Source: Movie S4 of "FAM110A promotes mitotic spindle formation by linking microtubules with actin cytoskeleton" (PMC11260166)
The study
The authors use human RPE1 cells (hTERT-immortalised) and purified proteins to ask what FAM110A does in mitosis, and whether it acts on actin filaments and microtubules. They deplete FAM110A with siRNA and express normal or mutant versions.

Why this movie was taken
It is the add-back condition of the depletion experiment. The cell was treated with FAM110A siRNA and carries doxycycline-inducible wild-type FAM110A tagged with mCherry. Four panels, left to right: SiRTub (SiR-Tubulin dye, microtubules); sAC-GFP (shuttling actin chromobody, a GFP-tagged nanobody that reports actin filaments); mCherry (the FAM110A fusion); Merge (microtubules magenta, actin green). Single-plane Airyscan confocal, 63x. By the protocol, filming starts about 1 min before nuclear envelope breakdown. One frame every 25 s; printed clock (min:s) runs 00:00 to 13:45. Scale bar 10 µm.

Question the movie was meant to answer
In a cell with wild-type FAM110A added back, where and when do actin filaments and microtubules appear as mitosis begins, and how do they relate in space and time?

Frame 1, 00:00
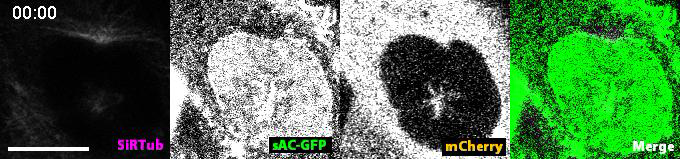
This RPE1 cell is about to trade its interphase skeleton for a spindle. As the nuclear envelope breaks down, centrosomal microtubules gain access to the chromosomes and must capture and gather them; in other RPE1 cells, branched actin filaments also assemble transiently at the centrosomes at this time (PMC6520610). FAM110A is being tested as a possible link between the two polymers, and here tagged wild-type protein replaces the depleted one.

The envelope is still a working barrier, so the cell is in late prophase: mCherry-FAM110A fills the cytoplasm but is about tenfold lower in the nucleus, while sAC-GFP is higher inside it. That nuclear signal is mostly diffuse, as expected of a shuttling probe.

Microtubules radiate from one centrosome at the nuclear edge. A fainter tubulin patch within the nuclear outline, about 8.5 µm away, is probably the second centrosome, lying against the nucleus. FAM110A forms a branched, star-like patch at the same place, which I read as cytoplasm in a fold of the envelope, perhaps pushed or pulled in by microtubules, with FAM110A possibly bound to the aster. The chromobody is brighter there than in the surrounding nucleus, although cytoplasm elsewhere has much less of it, so cytoplasm alone should look dark. Short branched actin filaments have therefore probably begun to form at this inner aster already, half hidden by the diffuse pool. A single plane cannot show whether they lie inside the envelope or outside it.

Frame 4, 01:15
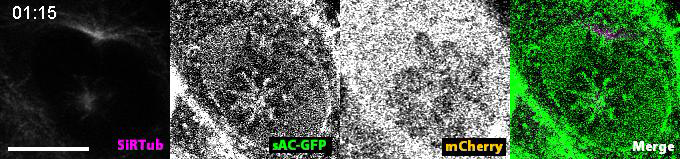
The nuclear envelope has lost its barrier, so microtubules can now reach the chromosomes. mCherry-FAM110A's nuclear level rises from about a tenth of the cytoplasmic level to a fifth by 00:25, two fifths by 00:50 and three quarters by 01:15. The chromobody's nuclear excess drains over the same period. A slow leak followed by rapid filling suggests disassembling nuclear pores, then wider rupture. The remaining dark patches are probably condensed chromosomes that exclude FAM110A.

The aster within the former nuclear outline has sharpened into a focus with short rays, supporting its identity as the second centrosome. The faint actin streaks seen around it at the start now stand out as a branched star, clear from 00:50. Loss of the diffuse chromobody pool helps reveal them, so how much is new assembly is unclear. The star's arms tend to point the same way as the aster's rays, so the two polymers probably already share tracks or are shaped by the same gaps between chromosomes. A thin actin line also runs along part of the old nuclear edge, where RPE1 cells are known to build a perinuclear actomyosin network in prophase (PMC13258745). The other centrosome has no comparable star.

FAM110A's own star has faded into the incoming protein, which favours cytoplasm in a fold but doesn't rule out binding to the aster or actin.

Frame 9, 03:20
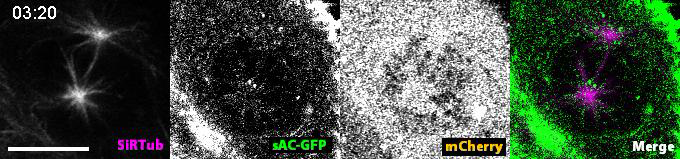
The two centrosomes are now building a spindle while the actin around them comes and goes. The actin star is strongest at 01:40, then by 02:05 resolves into curved strands beside the inner aster, plus one strand running inward from the other centrosome. A thin microtubule already grows from that outer centrosome along its strand at 02:05. By 02:30 a faint bundle crosses the gap between the two strands, and it becomes the first to join the poles, strongest at 03:20, when only actin puncta are left. Actin thus precedes this bundle by about half a minute and flanks both its ends within about half a micrometre, as expected if it guides microtubules; parallel growth through the same gap between chromosomes could look alike. The actin line at the old nuclear edge dims over the same period.

Microtubules follow the opposite course to actin: both asters brighten and become more radial. A second long ray leaves the inner pole but still points past the outer one. The poles stay about 8 µm apart.

The chromosomes FAM110A excludes form a loose ring around the inner aster by 02:30, so the aster is already at the centre of the chromosome mass. FAM110A shows no convincing enrichment on either polymer. A compact FAM110A-bright body appears outside the chromosomes from 02:30.

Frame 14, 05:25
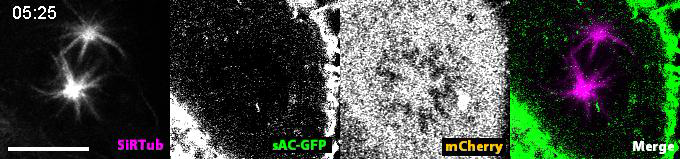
The cell is now in prometaphase, and it swaps its first interpolar link for a sturdier one after the early actin episode has ended. The bundle that had formed alongside actin loses its hold on the inner pole by about 03:45–04:10, leaving a stub at the outer pole. Over the same time a long inner ray meets a ray from the outer pole on the other side, making a kinked bundle that strengthens through 05:25. So the first actin-associated track is not the one that lasts. The poles also draw closer, from about 7.9 to 7.0 µm in plane, so net pull or tilt, not pushing apart, dominates now. Faint microtubules elsewhere in the cytoplasm fade between 03:45 and 05:00, consistent with shorter-lived mitotic microtubules and tubulin being reused at the brightening asters.

No actin star returns; a single streak about 1 µm long lies 3 µm from the inner pole at 05:25 only. Chromobody signal instead strengthens at the cell margin, and the edge draws inward on one side, probably cortical actin in a rounding cell.

FAM110A still outlines a ring of unaligned chromosomes around the inner aster, without clear enrichment on the spindle. Its bright body carries a chromobody patch, faint at 03:20, clear from 03:45 and mostly gone by 05:25, and a second such body appears briefly near 05:00. This may be transient actin on an organelle or aggregate, separate from the spindle.

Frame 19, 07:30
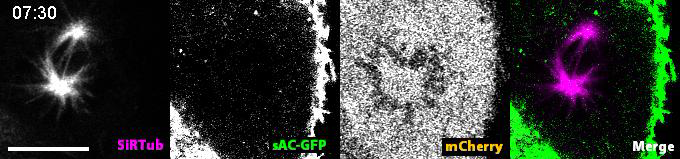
The cell is turning two loosely linked asters into a bipolar spindle while its chromosomes stay gathered around it. The curved bundle pointing away from the outer pole fades by about 07:05. Meanwhile the kinked link between the poles smooths into a thick arc, and thinner bundles inside it become clearer from 06:15. Microtubules facing the other pole or chromosomes are probably being stabilised there as unattached ones turn over. Poles remain about 7 µm apart.

In FAM110A's negative image the chromosome ring, already present in early prometaphase, becomes sharper around a clear centre containing the inner pole, with a radius of 3–4 µm throughout. Such rosettes, with kinetochores held on the sides of microtubules, are typical of early prometaphase in other cells (PMC5832872). The centre's FAM110A signal only matches the cytoplasm, so I see no spindle enrichment.

Visible actin filaments stay out of the spindle, and the chromobody remains at the margin. One edge draws inward, leaving spiky projections, probably retraction fibres of a rounding cell. The spindle shifts the same way, perhaps with the whole cell. The FAM110A-bright body shrinks after 05:25 and is barely detectable by 06:15, having dispersed or left the plane.

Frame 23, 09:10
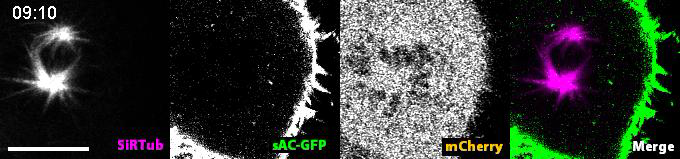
The cell is rounding up while its microtubules link the poles from both sides. A second curved bundle becomes clear opposite the thick arc from about 08:20, giving a cage-like spindle. The poles do not separate; their in-plane spacing falls from about 6.9 to 6.1 µm, perhaps because the spindle is shortening or tilting.

In FAM110A's negative image, the chromosome ring becomes less complete. One cluster spans the gap between the poles, where bundles bowing around chromosomes could explain the dark centre. Other chromosomes remain beyond the inner pole, so this is still prometaphase.

The actin-rich margin draws inward and becomes smoothly convex, and FAM110A's cytoplasmic edge retreats with it. The projections left outside contain actin but little visible FAM110A, supporting retraction fibres. Cortical contraction and loss of adhesion probably drive this.

A small actin patch flares between spindle and cortex at 08:20–08:45, then shrinks, and a FAM110A-bright spot lies within about 1 µm of it from 08:45. This resembles the earlier FAM110A body that carried actin, so the two proteins may meet on a vesicle or aggregate away from the spindle. No actin filaments reappear along the spindle, and FAM110A shows no enrichment there.

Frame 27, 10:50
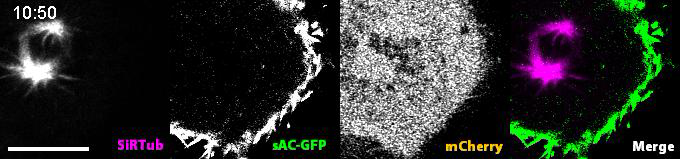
The spindle stays compact in prometaphase while the cell pulls in another side. The thick arc and the thinner opposite bundle both still join the poles, so the cage holds, though the opposite side looks hazier by 10:50. Short bundles from the outer pole end in the chromosome gap of FAM110A's signal, and are probably kinetochore fibres. In-plane pole spacing falls a little further, from about 6.1 to 5.6 µm, and both poles shift roughly 2 µm away from the actin-rich flank.

Chromosomes beyond the inner pole become harder to see, while the cluster in the inter-pole gap persists. This could be the start of congression or movement out of plane; no clear metaphase plate exists.

The lower margin lifts inward from 09:35, leaving actin-rich strands, while the far flank nearly stops. The cortical band thins and fragments, and outer projections break into puncta, consistent with retraction fibres detaching or leaving focus. One astral ray points toward the cortex from 09:35 without visible actin along it. FAM110A's bright spot beside the chromosomes persists to 10:00 although its actin patch has nearly gone, then is lost. Neither actin nor FAM110A is clearly enriched on the spindle.

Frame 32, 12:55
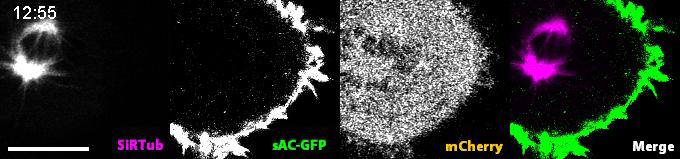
The cell is still in prometaphase, but its spindle is becoming better organised around the chromosomes. The bundle opposite the thick arc stays in place and is strongest at about 12:05, keeping the cage closed, and a haze around it clears. From 11:40, the thin bundles from the outer pole run further across the gap, as expected of maturing kinetochore fibres. In FAM110A's negative image, the chromosome cluster forms an oblique band across this gap, roughly perpendicular to the pole axis. This may be the start of a metaphase plate, though its outline stays ragged and a few dark patches remain around the inner pole. The poles remain close, about 5.5 µm apart in plane, so bundles are being rearranged without the spindle lengthening.

Rounding now reaches the lower margin. FAM110A's cytoplasmic edge there changes from notched to convex, while the sparse actin strands are replaced by a thicker, more continuous band by 12:30, probably reinforced cortex plus gathered retraction fibres.

The astral ray persists without actin alongside it, and FAM110A remains diffuse, so neither protein's signal suggests a second spindle-actin episode.

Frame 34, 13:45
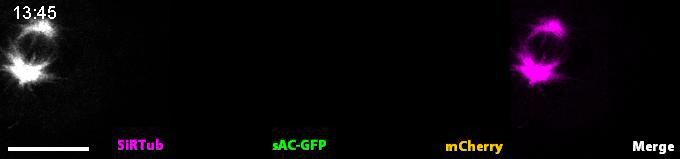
The cell ends the movie still in prometaphase, with microtubules from both poles enclosing and probing the chromosome gap. The two curved bundles still form a closed cage, and poles remain just under 6 µm apart. Short spikes from the inner pole are clearer in the gap at 13:20–13:45, probably kinetochore fibres matching those from the outer pole, which now look fainter. FAM110A's negative image at 13:20 keeps the ragged oblique chromosome band, so alignment is incomplete. The rounded cortex is nearly steady.

At 13:45 actin and FAM110A are entirely blank while tubulin is normal; those channels were probably not recorded, so this is not protein loss.

Overall, actin streaks are present at the inner aster before the envelope fully leaks, stand out as a star as it breaks down, flank the first interpolar bundle and disappear before the spindle matures. That first bundle was itself replaced, so any guidance would act on early tracks more than on the final arcs. This fits an early, transient role for actin, but FAM110A's mostly diffuse signal neither shows nor excludes a link, and one rescued cell cannot establish that FAM110A is required.

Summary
Entering mitosis, this RPE1 cell replaces its interphase skeleton with a spindle, while actin appears briefly inside the old nuclear territory and later dominates at the cortex. At 00:00 the envelope still excludes mCherry-FAM110A, yet short actin streaks probably already lie at the inner centrosome. FAM110A leaks in from 00:25 and reaches three quarters of its cytoplasmic level by 01:15, so microtubules can now reach the chromosomes. Actin stands out as a star around the inner centrosome, strongest at 01:40, becomes strands by 02:05, and is only puncta by 03:20. Microtubules do the reverse: both asters strengthen, and a first bundle spans the poles from 02:30, between actin strands from both sides. It breaks by about 04:10, and a kinked link on the other side replaces it and becomes the lasting thick arc. In FAM110A's negative image, chromosomes ring the inner aster from 02:30, then a cluster fills the gap between the poles from 08:20 and becomes a ragged oblique band. An opposite bundle closes a cage that persists, and probable kinetochore fibres enter the gap. Meanwhile the actin-rich margin rounds up, probably by cortical contraction and loss of adhesion. Pole spacing falls from about 8.5 to 5.5 µm in plane, and the cell ends in prometaphase without a clear metaphase plate.

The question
Partly answered. Actin streaks are already detectable at the inner centrosome at 00:00 and radiate clearly from 00:50, as the nuclear barrier fails, around an aster that is already present; at 01:15–01:40 actin arms and microtubule rays share directions more than chance. At 02:05 strands from both centrosomes point into the gap that the first interpolar bundle crosses from 02:30, and actin still lies along its ends at 02:55. By 03:20 that bundle is strong while actin is reduced to puncta. So actin peaks early, precedes the bundle by about half a minute and overlaps it for less than a minute. That order is what guidance predicts, and other work also sees actin precede kinetochore fibres (PMC6520610), but this bundle did not last. From 05:25 to 13:20 the spindle matures with no actin network beside it, only one brief 1 µm streak at 05:25; chromobody signal inside the cell falls strongly, so weak filaments could be missed. Whether actin guides, and whether FAM110A joins it, stays open: FAM110A is mostly diffuse, only one plane and one cell are seen, and the actin and FAM110A channels are blank at 13:45.

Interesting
1. Before envelope breakdown (00:00), a star of FAM110A lies at the inner centrosome, and the chromobody is also raised there. It is probably cytoplasm in an envelope fold that already holds actin filaments, because cytoplasm alone has little chromobody; the mutant-FAM110A cell of the same study has a fold dark in chromobody. Confidence is moderate for the actin and low for FAM110A binding; z-stacks with a lamin marker and an mCherry-only control would separate these.

2. The actin star surrounds the inner centrosome, while the outer one shows at most one strand (01:15–02:05). Contact with the nuclear interior or envelope remnants may favour filament assembly. The asymmetry is fairly clear here, but its cause is a guess; volumetric imaging of many cells with an envelope marker, plus acute Arp2/3 or formin inhibition, would test it.

3. The poles draw together by about 3 µm in plane while bundles bow around the chromosomes. This could be spindle tilt, net inward pulling, or incomplete rescue. The decrease is clear in this plane but its cause is not; 3D pole tracking through anaphase in control, depleted and rescued cells would distinguish them.

4. Actin patches appear twice beside compact FAM110A-bright bodies away from the spindle (03:20–05:00 and 08:20–08:45). They may be actin on an organelle or on FAM110A aggregates. Confidence is low; an endosome marker and the mutant protein at matched expression would test this.

